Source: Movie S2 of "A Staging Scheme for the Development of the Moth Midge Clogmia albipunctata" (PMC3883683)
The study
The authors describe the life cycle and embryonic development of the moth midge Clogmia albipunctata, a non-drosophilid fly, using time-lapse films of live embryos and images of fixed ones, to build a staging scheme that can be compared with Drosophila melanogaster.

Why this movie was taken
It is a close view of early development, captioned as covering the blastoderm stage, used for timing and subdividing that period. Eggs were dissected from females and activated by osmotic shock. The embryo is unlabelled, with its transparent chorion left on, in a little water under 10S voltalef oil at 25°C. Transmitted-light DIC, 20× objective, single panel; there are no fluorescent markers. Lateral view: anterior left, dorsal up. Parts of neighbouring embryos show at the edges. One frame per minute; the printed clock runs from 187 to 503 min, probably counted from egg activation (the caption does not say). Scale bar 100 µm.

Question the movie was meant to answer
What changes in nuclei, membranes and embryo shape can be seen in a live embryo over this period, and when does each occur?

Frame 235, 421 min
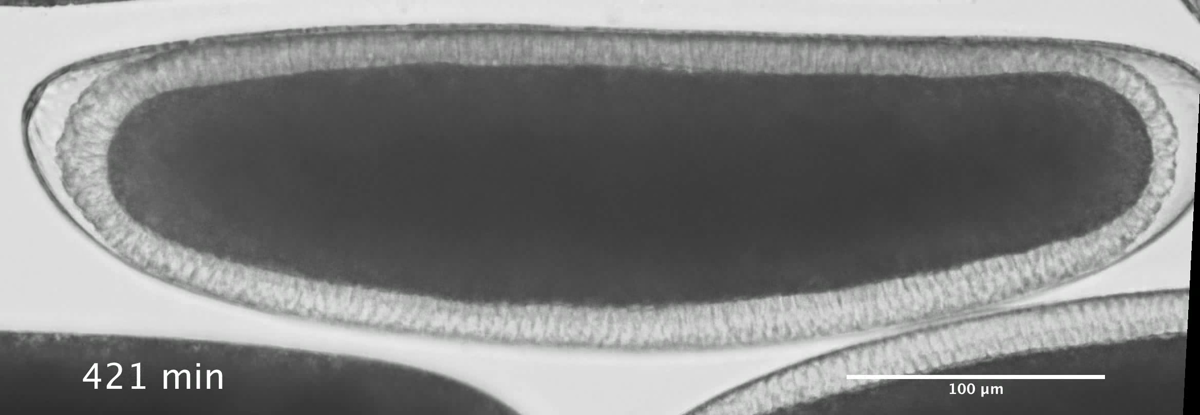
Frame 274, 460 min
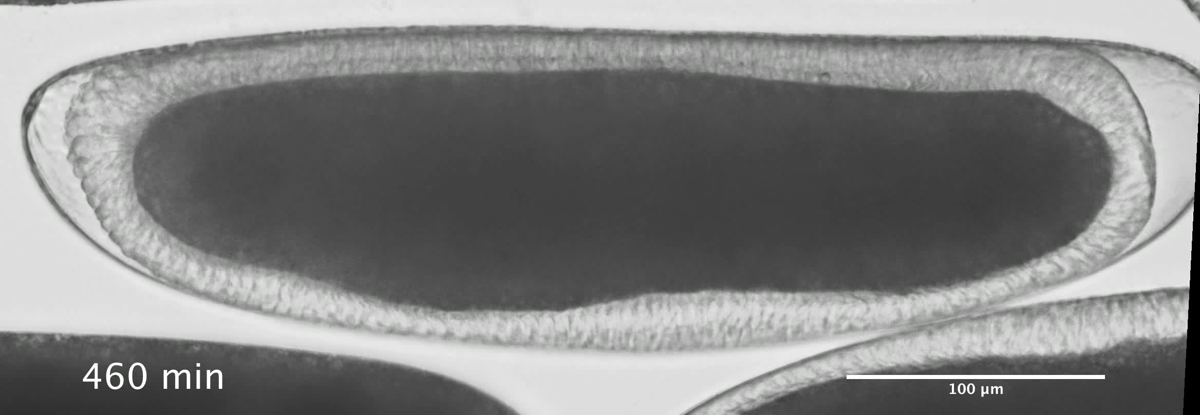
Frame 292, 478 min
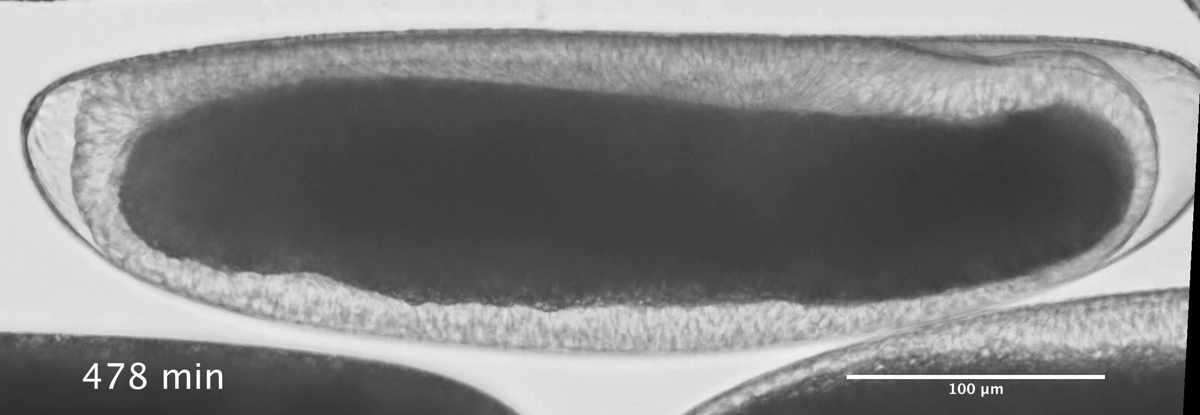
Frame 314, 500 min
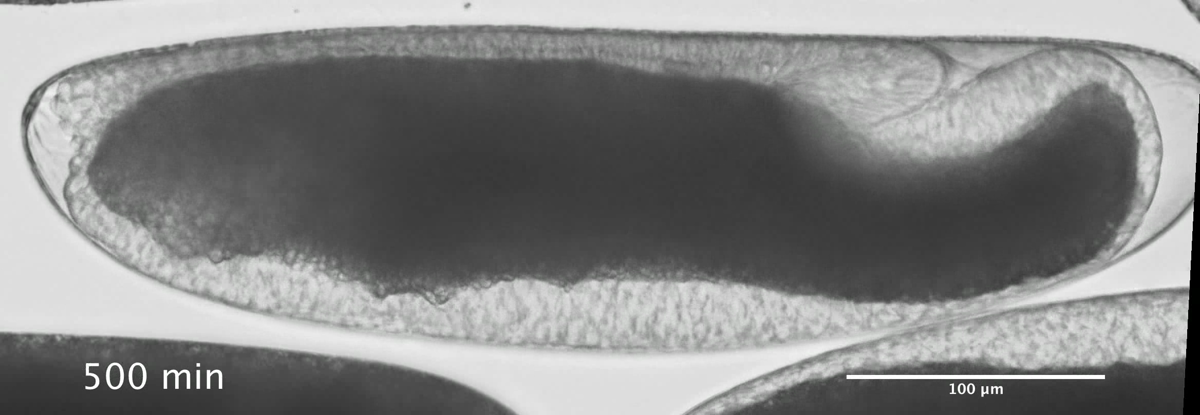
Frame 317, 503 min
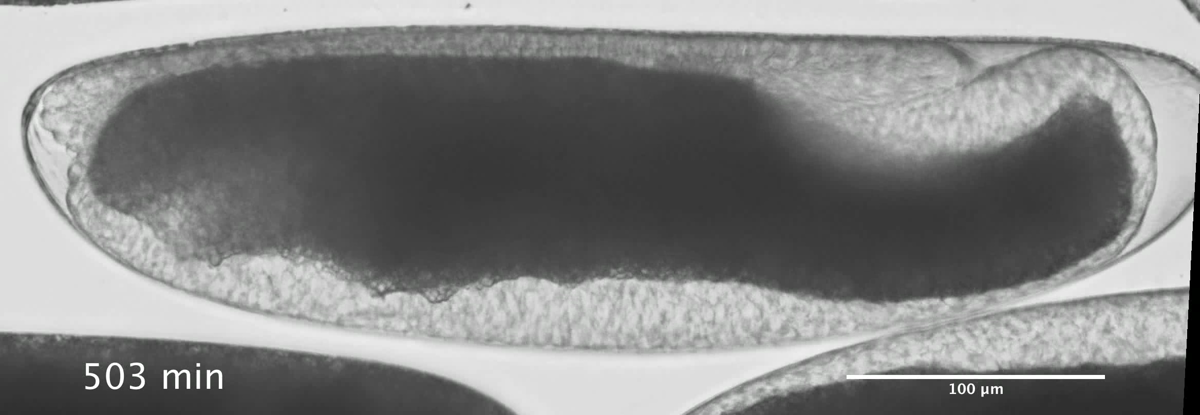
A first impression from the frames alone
Ordered columns turn into a mottled thick layer with a scalloped yolk edge, in two embryos at similar times. From about 466-475 min the ventral yolk border of the main embryo turns ragged and scalloped while the layer deepens to about 26 µm. The neighbour's visible layer loses its parallel columns over about 457-493 min, becomes mottled and thicker, and its yolk edge also turns irregular. Seeing this in two embryos makes an accident of one focal plane less likely. The cells may lose epithelial order and internalize individually or as a loose mass, as is known for mesoderm in the midge Chironomus riparius. Mitotic rounding or oblique viewing would also give mottling. The neighbour's orientation is unknown.

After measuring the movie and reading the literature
Belly layer thickens and roughens at gastrulation onset
In three of three moth midge embryos examined, the visible tissue layer thickens and its yolk border turns ragged as gastrulation starts, a landmark the authors already describe, but orderly cell columns are lost in only one of the two embryos where this could be measured.

The decisive tests for how cells enter the embryo, namely cross-sections and staining for mesoderm, membranes and mitosis, cannot be run on these films. What follows concerns visible shape only.

The film ends with the first movements of gastrulation. In the main embryo the midventral layer is about 19 µm deep at 440-449 min, turns smoothly wavy near 458, dips to 16.7 µm at 467 and deepens to 28.8 µm by 503. Its yolk edge roughens from 0.2-0.3 to 0.6-0.7 µm by 476 min. The neighbour's visible layer goes from 20 to about 27 µm, somewhat earlier, with an edge that is ragged only for a while. In Movie S1 the ventral layer dips and then thickens from about 18 to 22 µm by 494-501 min, and its edge roughens, though less clearly at a second threshold. Thickening and roughening therefore occur in three of three embryos. Roughness alone is not specific: it is also raised earlier, when yolk globules line the edge, and the dorsal layer roughens late while thinning.

The loss of columns does not hold up as a shared feature. In the main embryo, alignment of outlines with the surface normal falls for about 13 min at 447-459, then returns, reaching 0.38-0.41 at 486-503. The deeper band is upright late as well, which corrects my impression by eye. In the neighbour alignment falls from about 0.3 to about zero from 467 min. That is one of two embryos, and the neighbour's orientation is only inferred, so an oblique view remains a good alternative for it.

The simplest account is normal mesoderm internalisation and early germband formation. That is inferred; no cell was followed. A hidden furrow or groove fits the ordered main embryo and the authors' remark that they see a ventral furrow in unshown electron micrographs. Loose ingression, as measured in Chironomus by transverse sections, is not excluded but draws support from one embryo only.

The source paper already uses this event as its landmark: stage 5 ends when ventral cells show uneven apical and basal surfaces, and stage 6 brings medio-ventral thickening. Figures 2 and 9 show the thick ventral layer; Figures 3 and 6 add nothing on cell order.

The visible event is real and already described. Remaining open are the mode of internalisation in Clogmia, for which I found no direct published test, and why the two embryos differ in cell order.

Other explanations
1. A furrow or groove hidden in lateral view. For: the authors report a ventral furrow by scanning electron microscopy (not shown) and blame imaging for its absence in films; the main embryo's tissue stays ordered. Against: nothing visible, though flanks would mask it. About 60% as the mode.

2. Single-cell or loose-mass ingression, as in Chironomus riparius. For: that midge shows low epithelial integrity and a shallow groove, and the neighbour becomes isotropic (1 of 2). Against: the main embryo keeps its columns (1 of 2), and a furrow is reported. About 20-25% as the mode.

3. Mitotic rounding or out-of-plane division. For: some rounded profiles by eye at 482-488; C. albipunctata has double-layered head nuclei at early gastrulation. Against: that is the head; mitosis was rare in C. riparius mesoderm internalisation. About 10% as main cause of the thickening, more as a cause of mottling.

4. Oblique view, rolling or focus change. For: the neighbour's orientation is unknown, and it alone loses columns, so this may well explain that difference. Against, for thickening: negligible drift and 3 of 3 embryos. About 5% for thickening; about 40% as a contributor to the neighbour's mottling.

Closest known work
Nearest: PMC3883683 (source, opened). Same species, event and landmark, in words and in Figures 2 and 9. Left as new: only measurements, and the unexplained difference in column order between two embryos.

PMC5042651 (opened): Chironomus riparius mesoderm ingresses with low epithelial integrity, a shallow groove and rare mitosis, from fixed transverse sections. Different species and method; it lists the Clogmia staging paper, but the passages read give no Clogmia mesoderm data.

PMC12527943 (opened): C. albipunctata and others have double-layered head nuclei at early gastrulation; out-of-plane division was imaged live in C. riparius. Head, not ventral trunk.

PMC12527948 (opened): Clogmia head-trunk genes, no cephalic furrow; passages read do not describe mesoderm.

PMC5683363 (opened): twist and snail along the C. albipunctata ventral midline; passages read do not describe internalisation.

PMC6794076 (search abstract only): varied internalisation in insects.

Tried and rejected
- Column loss as a shared feature: rejected for the main embryo, in the outer band and late in the deeper band.
- My own by-eye reading of disordered deep cells in the main embryo: not borne out by the deeper-band measure.
- A check's single-tensor order measure (depended on depth band) and a check's main-ventral trace (failed edge fit): replaced.
- First S1 thickness measure, unstable outer edge: replaced by a fixed eggshell line.
- Focus loss or drift as cause of the thickening: not supported.
- Searches for Clogmia mesoderm internalisation and mosquito comparison: no direct report.

